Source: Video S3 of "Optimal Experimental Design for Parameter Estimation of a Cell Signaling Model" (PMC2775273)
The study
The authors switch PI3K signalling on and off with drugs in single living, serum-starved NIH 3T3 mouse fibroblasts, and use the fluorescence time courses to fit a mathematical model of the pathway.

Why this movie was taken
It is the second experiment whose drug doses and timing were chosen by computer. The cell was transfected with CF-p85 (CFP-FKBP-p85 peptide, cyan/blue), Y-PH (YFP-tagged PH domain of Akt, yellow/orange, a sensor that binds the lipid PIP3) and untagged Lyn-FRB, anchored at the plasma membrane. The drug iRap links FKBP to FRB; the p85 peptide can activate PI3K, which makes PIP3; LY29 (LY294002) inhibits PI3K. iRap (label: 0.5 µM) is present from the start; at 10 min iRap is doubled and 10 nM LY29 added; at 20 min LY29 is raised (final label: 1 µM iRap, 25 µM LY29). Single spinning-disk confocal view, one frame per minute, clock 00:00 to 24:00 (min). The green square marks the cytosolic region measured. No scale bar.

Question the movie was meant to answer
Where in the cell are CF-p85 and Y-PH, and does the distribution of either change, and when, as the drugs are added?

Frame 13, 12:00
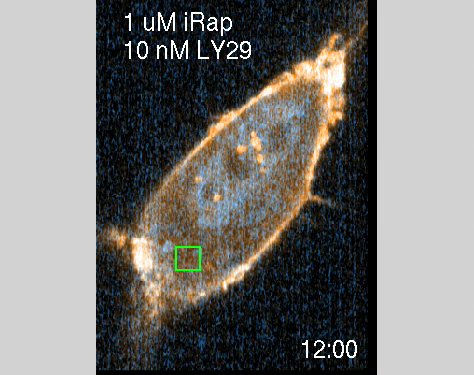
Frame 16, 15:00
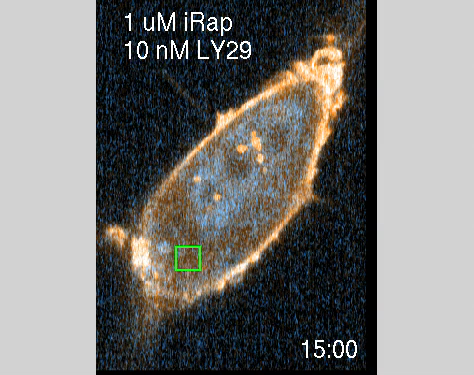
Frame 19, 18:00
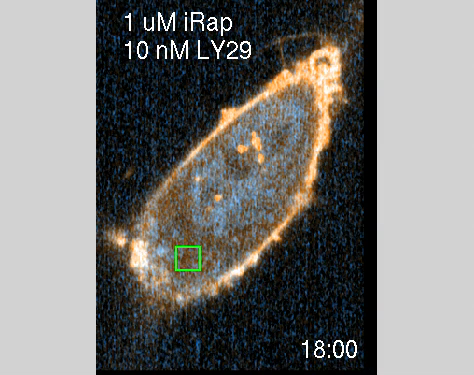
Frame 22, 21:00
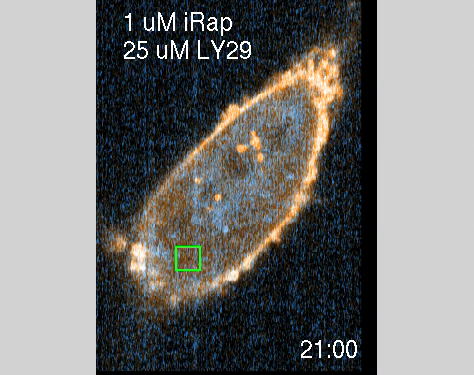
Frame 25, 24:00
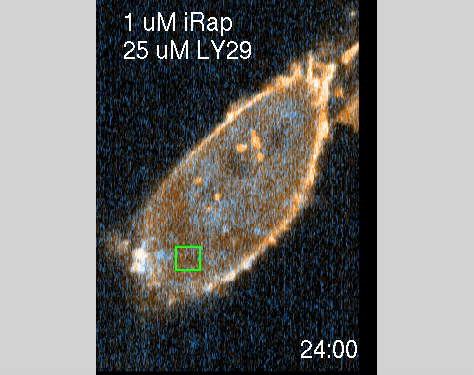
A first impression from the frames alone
Discrete CF-p85 puncta without Y-PH stand out around the time of the high LY29 dose. Frames: small CF-p85-rich dots with little Y-PH become distinct below the nucleus at 20:00-24:00. One stays in nearly the same place from 20:00 to 23:00, and more than one is visible at 23:00-24:00. A less compact streak is already there at 19:00, so the start may precede the dose. Inference: these could be endosomes carrying internalized Lyn-FRB/iRap/CF-p85 with little sensor-binding lipid. Established knowledge: at 25 µM, LY294002 also inhibits other kinases including Vps34, and Vps34 loss enlarges or stalls endosomes. The drug might therefore be changing endosome traffic as well as class I PI3K. If p85 leaves the surface this way, a model with one membrane pool would miss a sink.

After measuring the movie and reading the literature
Activator dots inside cells predate the high inhibitor dose
One clear dot of the PI3K activator, and probably a second, lies inside this cell around the last inhibitor dose, but another cell filmed by the same authors fills with such dots after the recruiting drug and before any inhibitor, so the inhibitor is not needed to make them, although whether they are newly swallowed membrane is untested here.

What cannot be tested comes first. There is one cell per protocol, no organelle marker, untagged Lyn-FRB and no control without the iSH2 peptide. The identity of the dots, and how they form, is therefore inference.

The first reader saw CF-p85 dots without Y-PH near the 25 uM LY29 dose and suggested internalised activator, perhaps with endosomes altered through Vps34.

In Video S3 one dot is real from 21:00 to 24:00. It keeps its place within a pixel for four frames and scores 6.4 robust SD in their mean, against 3.1 for the strongest negative peak. It is not shown to be sensor-free: YFP there is 1.3-1.4 times its surround, which may be sensor or colour leak. A second, fainter dot is probable and already visible at 14:00, 17:00 and 18:00, and a CFP-rich patch at the left pole precedes the dose too. Across the whole region, CFP peaks never outnumber negative ones, so the movie shows no rise in dot number.

The decisive comparison is Video S1, the only cell with an iRap-only window. With one absolute threshold, and nucleus and edge excluded, CFP peaks number 2-10 per frame before iRap acts, and 20-26 at 08:00-14:00, before LY29; the nucleus stays at 0-1 (frames). LY29 is not needed there. Against a complete acquittal, dot density rises by about a third under LY29 while the cell shrinks. Video S2 agrees by eye, but weakly by number: its distal dots increase, its juxtanuclear peaks do not beat the negative control, and its early ratio jump is only the emptying cytosol. Its raw juxtanuclear signal rises late. I therefore do not claim a fast, pre-existing pool.

The best reading is that iRap places CF-p85 on internal membranes carrying Lyn-FRB, probably including new endosomes. The Vps34 idea rests on the timing of one dot, which focus or a passing organelle would explain as well.

The source paper partly knew: it fitted a fraction of signal on internal membranes and placed its square to avoid passing organelles, and its Figs 2D and 3D show cyan patches and specks. The nearest known result, PMC10960865, which I opened, shows iSH2 on Lyn-FRB driving AP2/clathrin endocytosis within minutes, also in LY294002. What is left as new is small: likely unremarked earlier examples in NIH 3T3 cells. The deciding test is FKBP-only and AP2-motif-mutant controls with tagged Lyn-FRB.

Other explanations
1) 25 uM LY29 alters endosomes through Vps34 (first reader). Against: 1 of 1 cell with an iRap-only window makes the dots before LY29; dot B and the pole patch precede the dose in S3; S2 patches persist when LY29 is reduced. For: dot A is first clear 1 min after the dose (n = 1 dot), and S1 dot density rises about a third under LY29, with the cell also shrinking. Main cause 0.07; some added effect 0.2.
2) Noise or video artefact. Dot A: rejected by four-frame persistence and the averaged image, 0.05. Dot B: about 0.3. Single-frame dots and the 19:00 streak: mostly noise.
3) Unmasking as cytosolic CFP falls. Explains part of the visibility, and most of the ratio rise in S2. Against it as the whole cause in S1: the fixed absolute threshold finds more peaks than before while total signal falls (168 to 100). Structures with faint bound CFP hidden under bright cytosol are not fully excluded. 0.15.
4) Focus drift or a passing organelle setting the timing of dot A. Not testable in one plane; 0.5 for timing only.
5) Autofluorescent lysosome. Not excluded for dot A alone; unlikely in S1, where onset follows iRap.

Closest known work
Nearest, PMC10960865 (opened; Nat Commun 2024). Same: FKBP-iSH2 recruited by rapamycin to Lyn-FRB, cytosolic puncta within several minutes, forming normally in 50 uM LY294002; Rab5/LAMP1-positive, dependent on AP2 motifs, clathrin and dynamin, p85beta-specific, fewer at 23 C. Differs: HeLa in Fig 1d, YFP-iSH2, with markers and controls. It says such puncta were not documented in past iSH2 work, citing Suh 2006 and Inoue & Meyer 2008. Left as new: only that these 2009 NIH 3T3 movies contain likely unremarked earlier examples.
PMC2518103 (opened): sister probe YF-iSH is p85beta 420-615 used with Lyn-FRB. That CF-p85 carries the same fragment is inference.
Not opened, abstracts from searches only: PMC5524651, PMC5428707, PMC7531007 (Src-family kinases and Lyn on perinuclear, Golgi and recycling membranes); PMC8946653, PMC4209782 (Vps34 inhibition and early endosomes).

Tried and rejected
A check printed nothing; rerun as a check (frames 1-3 there had a failed mask and are ignored). Contrast-normalised peak counts are inflated by noise as cytosol dims: S1 negatives also rise, from 5-11 to 18-28; replaced by the fixed absolute threshold of a check. Counts above local robust SD are equivocal: S1 4-9 before v 3-11 after, S2 0-4 throughout, because dots raise the SD. S1 perinuclear granularity (0.043 to 0.12-0.13) is dropped as evidence: its box may include the nuclear edge, whose contrast rises as cytosol empties. The S2 region/cytosol jump is dropped as evidence of accumulation: the raw signal does not rise at that time. S2 YFP is not flat: juxtanuclear/cytosol 1.0 to 1.27 after LY29 is reduced, but the nucleus rises too, 1.2 to 1.5. The sensor fixed-pattern test failed, so a hot pixel for dot A is argued against only by its size of several pixels and its absence earlier.

